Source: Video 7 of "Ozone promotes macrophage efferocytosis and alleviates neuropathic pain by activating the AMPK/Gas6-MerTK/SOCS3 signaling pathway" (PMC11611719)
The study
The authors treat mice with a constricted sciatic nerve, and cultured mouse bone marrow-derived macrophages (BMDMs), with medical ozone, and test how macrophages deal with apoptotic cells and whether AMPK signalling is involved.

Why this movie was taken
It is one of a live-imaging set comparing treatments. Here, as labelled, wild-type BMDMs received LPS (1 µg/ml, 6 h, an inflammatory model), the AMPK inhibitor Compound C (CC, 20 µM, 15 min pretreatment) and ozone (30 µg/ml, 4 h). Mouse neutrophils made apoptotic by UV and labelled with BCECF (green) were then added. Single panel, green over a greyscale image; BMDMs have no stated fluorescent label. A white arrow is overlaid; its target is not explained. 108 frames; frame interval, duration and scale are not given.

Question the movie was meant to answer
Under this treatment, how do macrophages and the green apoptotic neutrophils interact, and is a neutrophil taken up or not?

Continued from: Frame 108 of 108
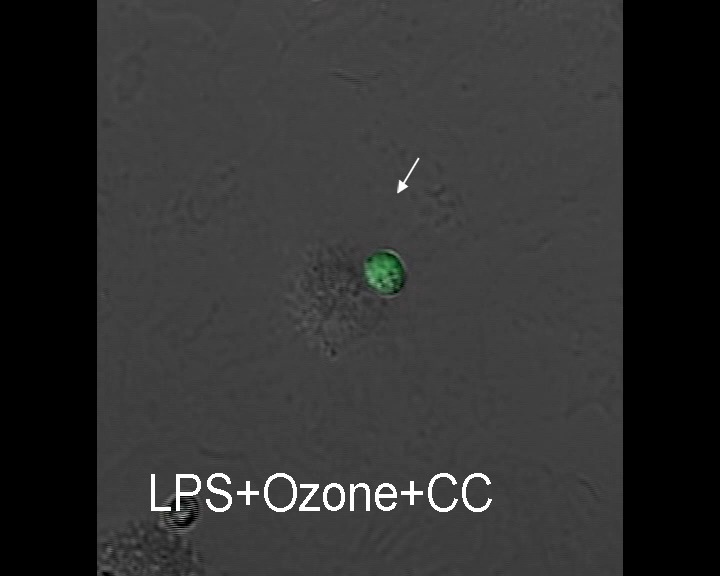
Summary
Macrophages clear apoptotic neutrophils by recognising exposed phosphatidylserine, then wrapping the corpse in actin-driven membrane and acidifying the closed phagosome. Here one probable macrophage, a granular centre with a very thin surrounding sheet, meets one BCECF-filled neutrophil but does not visibly complete that sequence. Between frames 1 and 24 the neutrophil approaches from about two diameters away, wandering at first, and reaches the granular margin. Inward flow of the macrophage's cortex could carry it, but so could drift. At frames 28–29 it jumps sideways along that margin, so attachment is loose at most. From about frame 34 it stays almost parked, creeping slightly, and after about frame 100 it slips a little along the margin and outward. Probable ruffles form and vanish throughout, some perhaps from neighbouring macrophages, so protrusion continues without gathering around the corpse. BCECF rises and falls in steps with focus, but also declines slowly, ending about 40% below its start. Bleaching or slow leakage probably explains this; there is no abrupt loss. Frame intervals are unknown, so rates cannot be given.

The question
Partly answered. The macrophage and neutrophil come together and stay in apparent contact from about frame 24 to frame 108, but no uptake is visible. The main evidence is the sideways jump at frames 28–29, the corpse still at the edge of the granular centre with a bright rim at frame 71, and the small outward slip after frame 100 with BCECF largely retained. Companion movies show what uptake looks like: with LPS plus AICAR the corpse sinks into the granular centre and loses over 90% of its signal, and with ozone alone a corpse at a macrophage loses nearly all of it within two frames. An apparently uningested corpse beside another macrophage in the AICAR movie fades by about 45%, much as here. The rim disappears at frame 87 in one step as BCECF brightens, so that was probably focus and does not show burial. Contact is seen only in projection, so receptor binding is unproven, and a thin cup or very recent, unacidified enclosure could be missed. With one encounter per treatment, the movie cannot show that Compound C, or AMPK, prevented uptake.

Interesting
First, the macrophage probably keeps ruffling while building no visible cup (frames 5–108). Its actin machinery may work while corpse recognition or local signalling fails. In other work, Compound C blocked a drug-induced rise in surface MerTK on BMDMs (PMC5495389), which is one possible route. I am moderately sure of the ruffling, less of its owner. LifeAct and membrane labels, with MerTK and phosphatidylserine staining, would test this.

Second, the corpse goes from rolling and jumping (frames 28–29) to parked with fixed specks (from about frame 34). Weak tethering may have strengthened without triggering engulfment; other BMDM work shows that binding and uptake can separate (PMC9789999). My confidence is low to moderate, since settling looks similar. Gentle flow or optical-tweezer pulling, with and without annexin V masking, would separate these.

Third, a body with almost no BCECF passes the macrophage centre (frames 83–108) and ends at a neighbouring macrophage's margin, while the labelled corpse stays near its site. It could be a dye-depleted corpse drifting past or a live, motile cell. I am sure of the passage, unsure of its identity. Viability dye, annexin V, a neutrophil marker and tracer beads to reveal flow would help.

